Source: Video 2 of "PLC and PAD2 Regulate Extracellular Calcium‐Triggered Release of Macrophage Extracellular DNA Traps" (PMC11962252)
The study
The authors differentiate human blood monocytes into macrophages, prime them with lipopolysaccharide (LPS), expose them to extracellular calcium, and ask how the cells and their DNA respond.

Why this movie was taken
It follows individual cells live. The macrophages were differentiated with gm-CSF for 3 days, primed with LPS (1 ng/mL) and stimulated with 1 mM extracellular calcium. Blue is DRAQ5, a DNA dye that can enter intact cells; green is Sytox Green, a DNA dye that intact membranes normally exclude. Grey appears to be transmitted light. Single panel, confocal, 37°C, about one image every 3 min; the printed clock runs from 0 to about 3 h 2 min. Whether time zero is exactly the moment of calcium addition is not stated. The small scale bar appears to read 7.5 µm.

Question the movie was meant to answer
What happens to the cells and to the two DNA dyes after calcium stimulation, when, and in how many cells?

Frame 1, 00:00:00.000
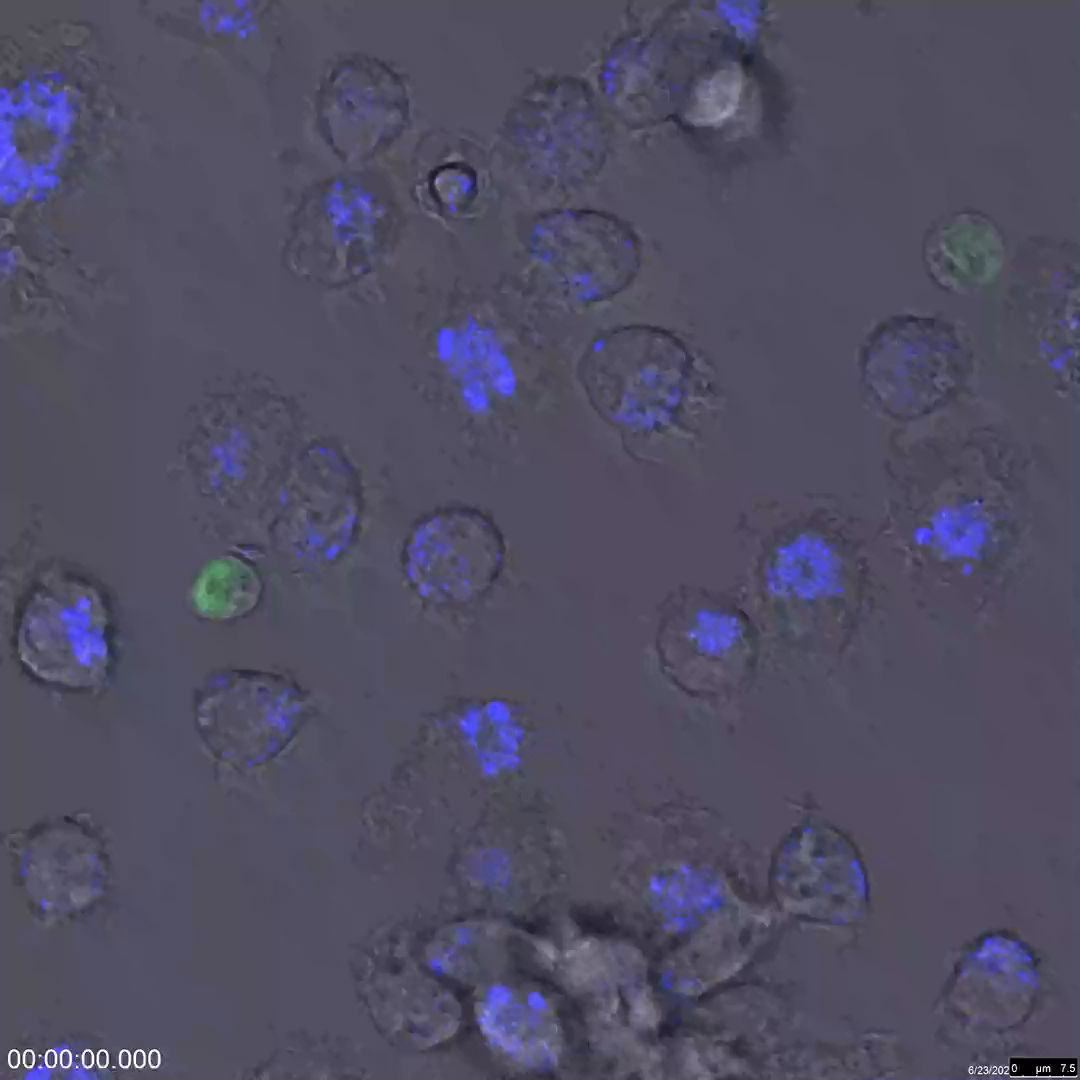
These are human macrophages grown from blood monocytes in GM-CSF: adherent, phagocytic cells that ruffle their membrane and take up material from the medium. LPS acts through TLR4 to prime them, raising pro-IL-1β and NLRP3. In other work, raised extracellular calcium can then activate NLRP3, through calcium-sensing receptors or uptake of calcium-phosphate particles, and gasdermin D pores can lead to lytic death. Some macrophages also release DNA as extracellular traps. The two dyes test these outcomes: DRAQ5 enters intact cells, whereas Sytox Green reaches DNA only once the membrane fails or the DNA is outside.

At clock zero nearly all the macrophages still exclude Sytox. Some are rounded with crisp margins, others spread thin with granular, ruffled skirts, and a clump sits at the lower edge. Only two of roughly 25 to 30 cells are Sytox-positive; both are small and round, so probably cells that were already dying, though calcium may have been added before this frame. DRAQ5 varies widely and is clustered or punctate, often off-centre or scattered through the cell, rather than filling a smooth nucleus. Some of it may therefore lie in cytoplasmic compartments such as lysosomes, so it cannot be read simply as nuclear shape. No extracellular DNA clouds are evident.

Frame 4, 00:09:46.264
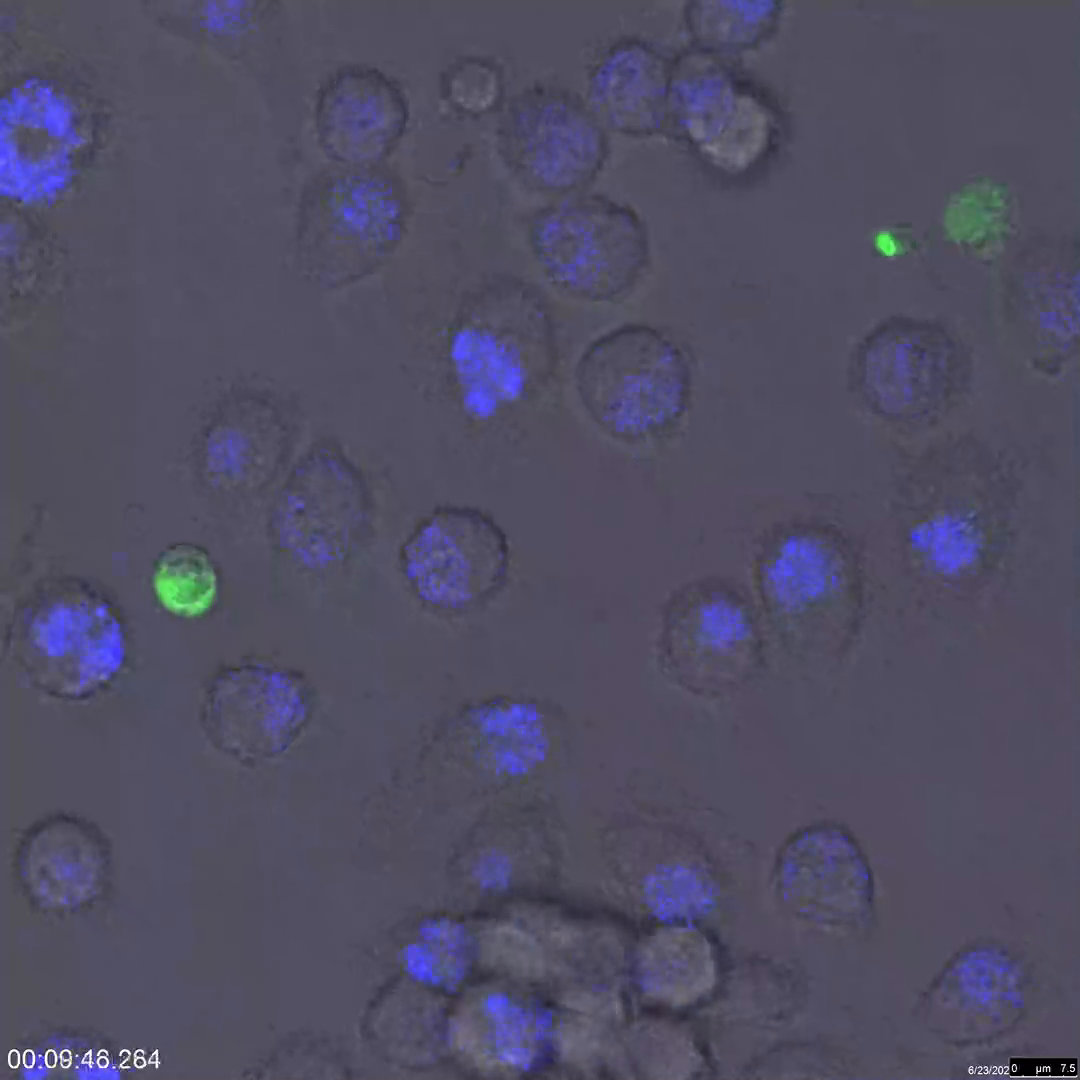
The macrophages are still keeping Sytox out ten minutes in, so calcium has not yet caused widespread membrane failure; what changes first is their surface and shape. Cells that carried ruffles and fringes at clock zero have smoother, rounder margins, largely within the first three minutes, and elongated cells in the lower clump have rounded up. This probably reflects cortical actin reorganising and adhesions loosening, although a small focus shift could also hide thin ruffles.

DRAQ5 now spreads more evenly through several cells that began with scattered puncta, and it covers more of the macrophage at the left edge. Continued dye loading or a change of focal plane could explain this as well as chromatin changes.

Sytox brightens about threefold in both already permeable cells, so their DNA is still filling with dye; either their membranes failed shortly before clock zero or the dye was added late. The left one also shifts position, probably as a loosely attached corpse, and the right one has lost its crisp outline. A small, intensely Sytox-positive body appears by 6.5 minutes and moves far by the next image, so it is probably a drifting DNA-bearing fragment rather than a newly dying macrophage.

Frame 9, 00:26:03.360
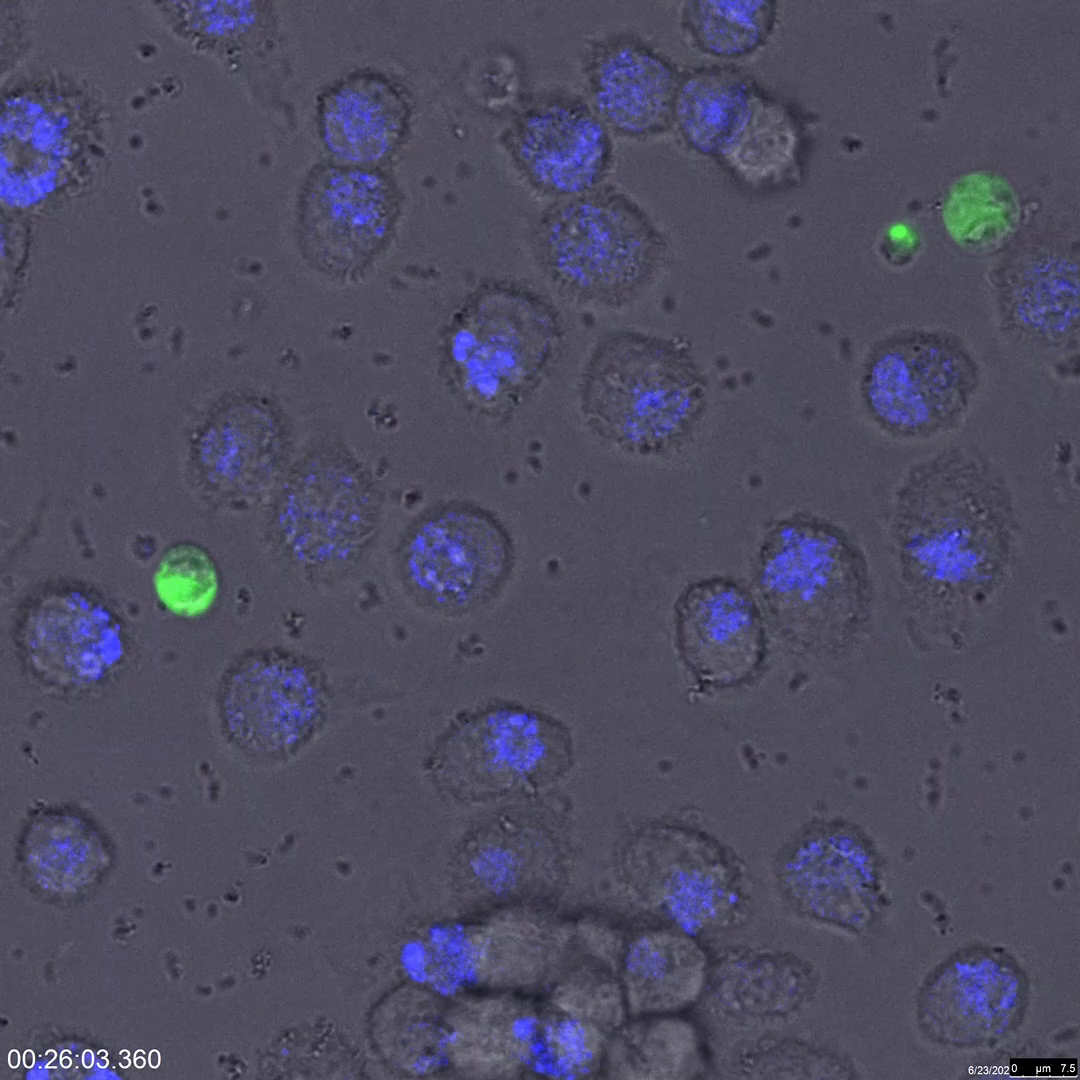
The macrophages still keep Sytox out at 26 minutes: the signal stays in the same two small round cells and the small body, with no new permeable cell. What changes is their surroundings. Dark particles, a few at about 16 minutes and many by 19.5, now dot the surface between cells, singly and in small clusters of grains about 1 µm across. These are probably calcium-phosphate particles forming and settling. In other work, monocytes engulf protein-coated calcium-phosphate particles and activate NLRP3, but those are nanometre-sized and invisible by light microscopy; visible precipitates formed there only without serum (PMC7447633). The grains here are therefore larger aggregates or another precipitate. Focus moving toward the coverslip could exaggerate their sudden arrival. Uptake cannot be confirmed here.

The macrophages regain rough, fringed margins and several look broader, consistent with active ruffling and spreading. This weakens my earlier reading of rounding and lost adhesion, which may largely have been focus, as may the Sytox-positive cell's lost outline.

DRAQ5 now resolves into a kidney-shaped patch, probably the nucleus, in one cell at the right, but stays patchy in most others. The small Sytox-positive body has stayed put since 13 minutes beside a dark remnant, so it is no longer drifting.

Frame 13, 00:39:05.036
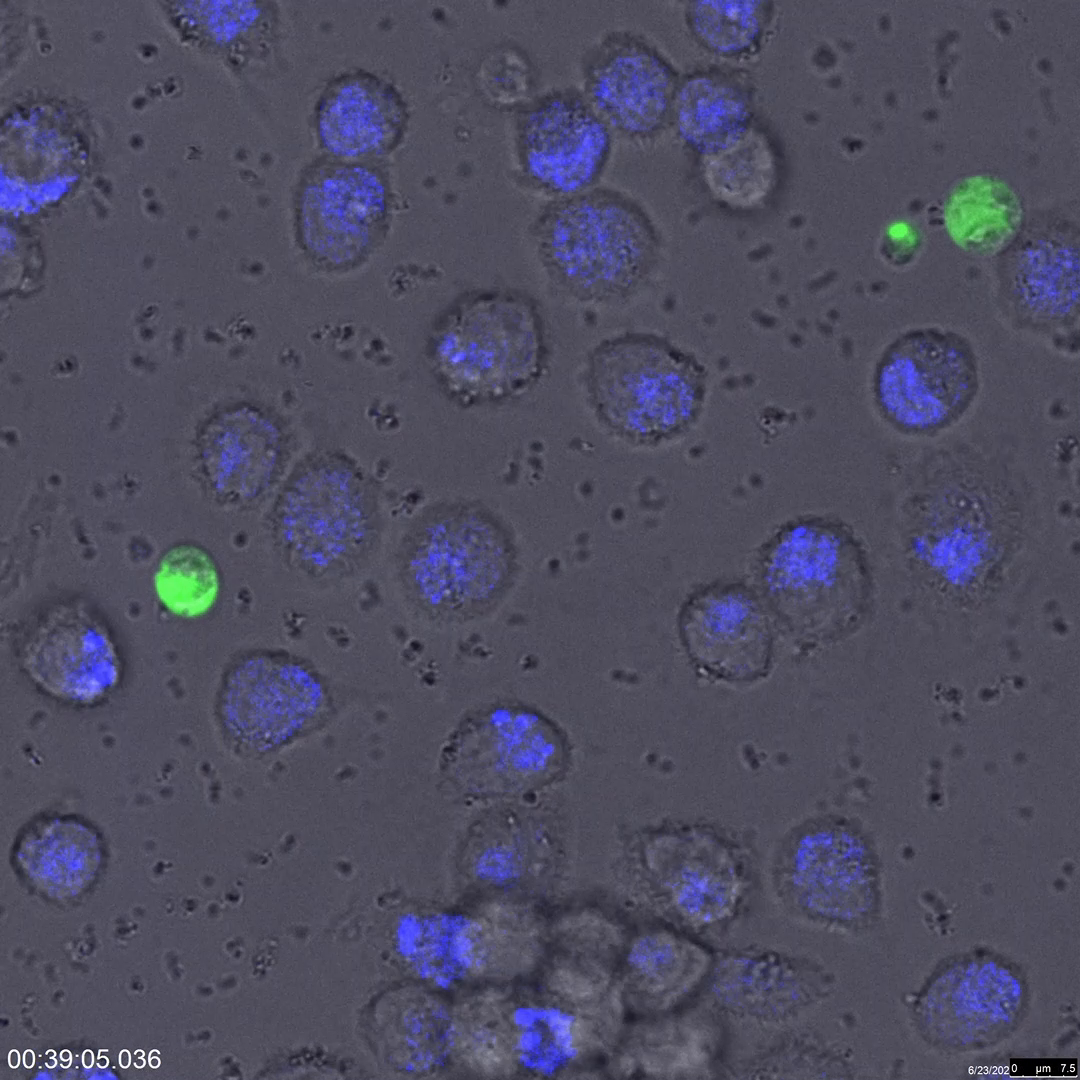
The macrophages remain alive at 39 minutes, at least by membrane integrity: Sytox still marks only the same two small round cells and the small body. Calcium has therefore produced no visible lytic death or DNA release, so any inflammasome signalling under way is not yet causing leakage.

The particles are more numerous, and many clusters hold their positions between images. They are thus probably stuck to the substrate, which makes focus alone a weaker explanation for their arrival. Dark grains now overlap or touch several macrophages, including the large upper-central one, which has lost its crisp rim. That fits contact and perhaps early phagocytosis, though particles lying beneath a cell would look the same. The same cell also loses more than half of its clustered DRAQ5 after 26 minutes while still excluding Sytox, perhaps because it is starting to lift from the optical plane.

The macrophages are also remodelling individually: one at the lower left becomes wedge-shaped, while one at the right flattens into a faint, wide skirt. DRAQ5 gathers into a crescent in the left-edge cell, and the kidney-shaped patch at the right becomes sharper. Nuclear repositioning, moving dye-filled compartments or a changing optical section could explain this; it does not establish chromatin condensation.

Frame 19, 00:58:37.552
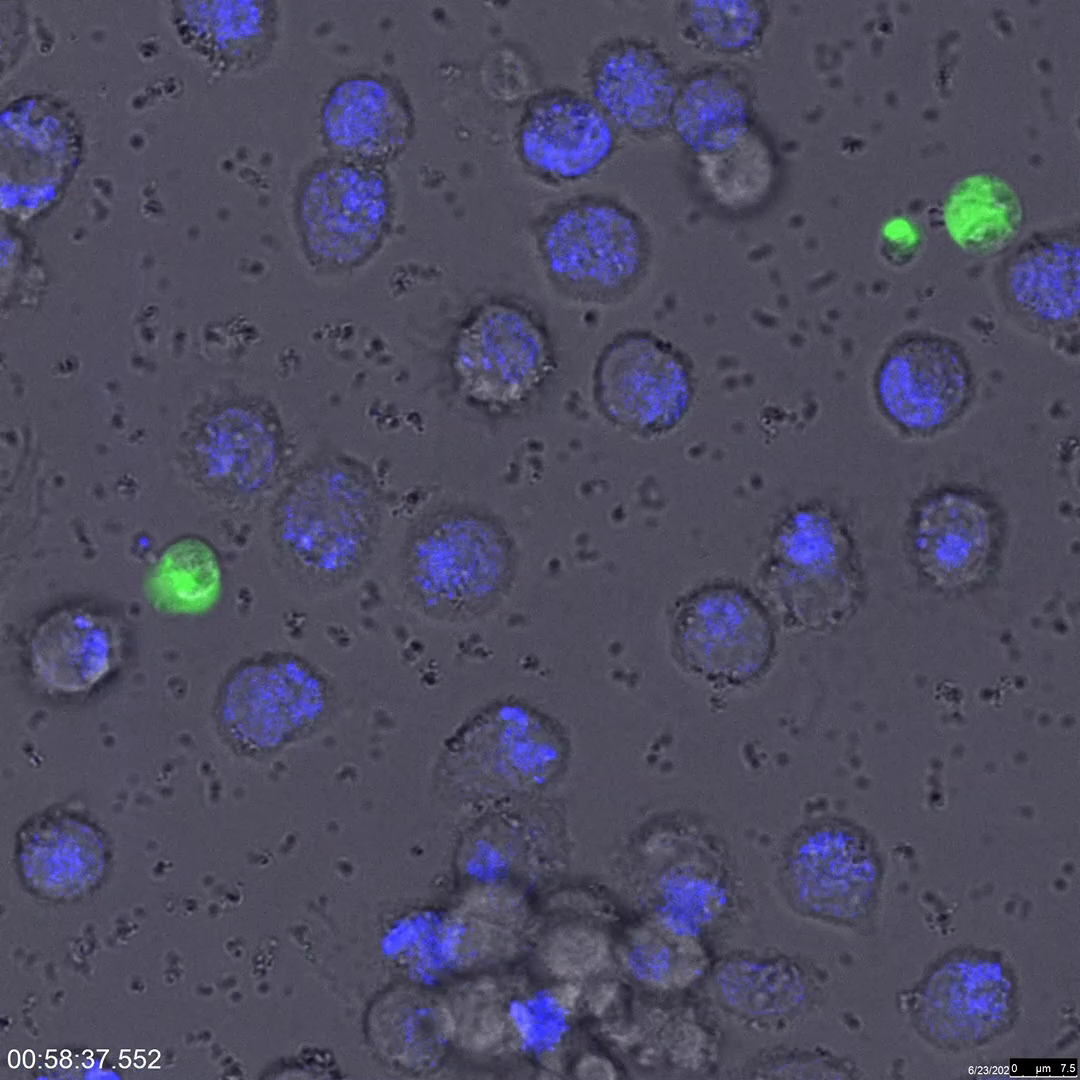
The macrophages remain intact and motile at nearly an hour: Sytox still marks only the same two round cells and the small body, so calcium has produced no new visible lysis or DNA release.

Their spreading is reversible. The macrophage at the right draws in its wide skirt by about 42 to 45 minutes and ends compact and round, probably through actomyosin contraction. Above the lower clump, another shifts its DRAQ5 patch toward its neighbours by 45 minutes and keeps it there.

Particle contact is now clearer: the lower cell of the central-right pair shows a thin projection at 42 to 45 minutes, and from 49 minutes a short string of grains stays at that margin. This suggests capture by a protrusion, but not engulfment. Particle cover between the cells still rises, by about a fifth over these 20 minutes, but more slowly than before, so precipitation has slowed without stopping.

The left Sytox-positive corpse changes too. From about 42 to 49 minutes it flattens on one side and a Sytox haze spreads from that edge, probably as DNA starts to leak. The small DRAQ5-positive, Sytox-negative body beside it has been attached since about 20 minutes, so it is not a product of this change; its origin is unclear.

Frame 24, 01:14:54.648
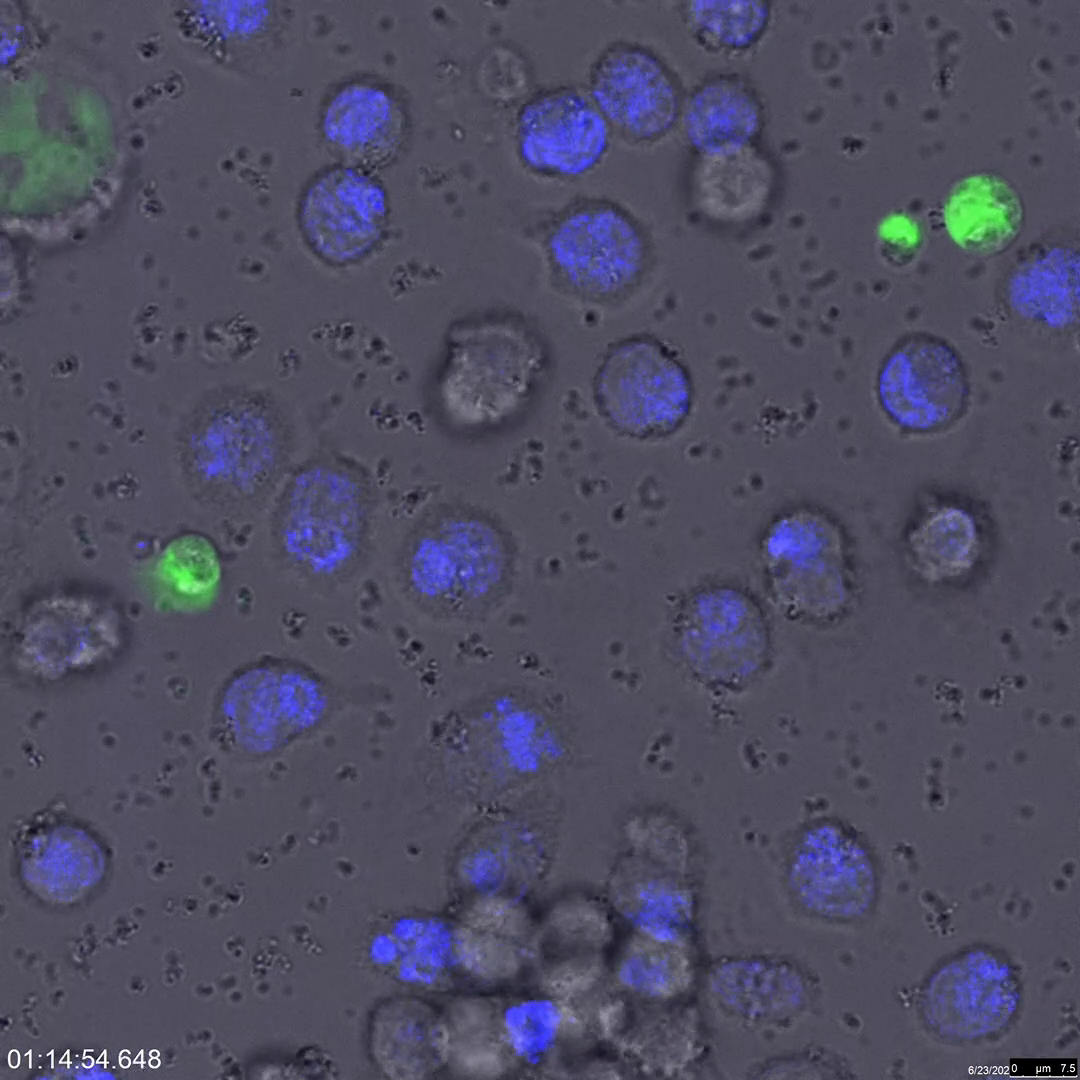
The first new lytic death begins here: the macrophage at the upper left edge fails after about an hour, in ordered steps. By about 62 minutes it has lost its DRAQ5 clusters and crisp rim and become a swollen ghost, still without visible Sytox. Sytox appears faintly at 65 minutes, then fills a widening, lobed area inside a blebbed margin; that area grows about 2.5-fold by 75 minutes. This suggests osmotic swelling after membrane failure, with chromatin loosening and spreading. Pyroptosis through gasdermin D would fit, as would early trap formation, but neither is tested. DRAQ5 disappears before Sytox shows, so simple dye competition is a weaker explanation; compartments may have emptied, or bound dye dispersed.

Three other macrophages exclude Sytox while showing little DRAQ5: the one near the left Sytox-positive corpse and the one at the right lose theirs around 62 to 65 minutes, and the large upper-central one, already fading, dims further. All three look raised or contracted, so they could be pre-lytic or simply out of the optical plane. Most cells remain intact, and one above the lower clump flattens further, still actively spreading. The left corpse's Sytox haze widens, favouring slow DNA leakage.

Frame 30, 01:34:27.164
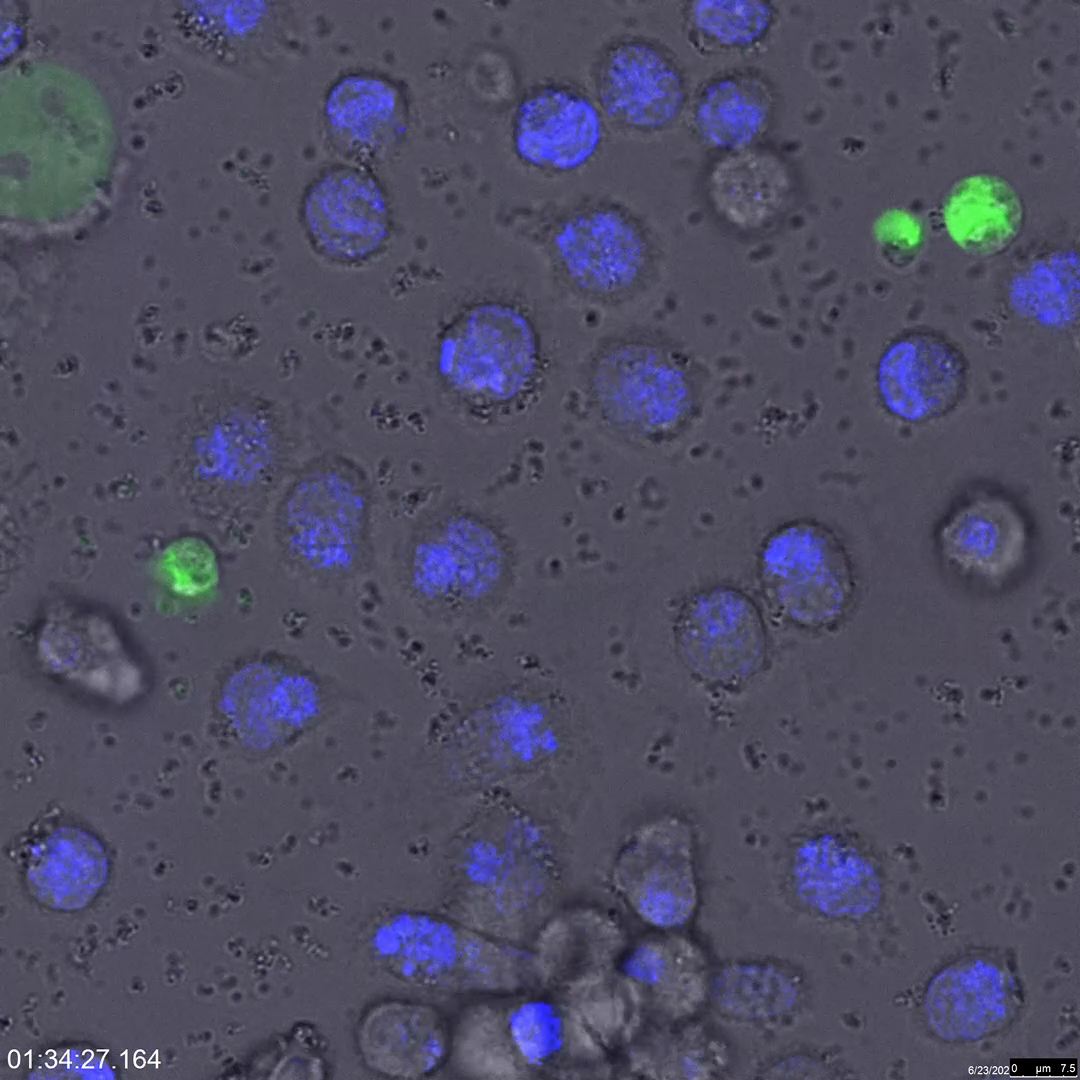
The large upper-central macrophage turns out to be alive and re-attaching, not heading for lysis. From about 81 minutes it settles from a raised, irregular shape into a round cell with a fringed base, and its DRAQ5 returns while Sytox stays out. Its earlier DRAQ5 loss was therefore probably partly a lift out of the optical plane. That also weakens my reading that DRAQ5 disappearance in the dying cell was an early step of death. The macrophage at the right regains a small central DRAQ5 patch but remains raised, while the one near the left corpse elongates, also excluding Sytox.

The lysed cell's DNA keeps spreading: its Sytox area grows by about a third more before levelling off, and the lobed pattern evens out into a smooth disc with a few dark gaps. The blebbed margin persists beside it. The sharp outer edge suggests that loosened DNA is filling a retained, swollen envelope rather than being cast out as strands.

Death is also starting next door. The neighbour just below it, at the left edge, has lost its dark rim and DRAQ5 by 94 minutes and become a pale ghost that still excludes Sytox. The lower clump loosens: one cell extends a long, flat body by 94 minutes and the cell above it broadens, showing active spreading.

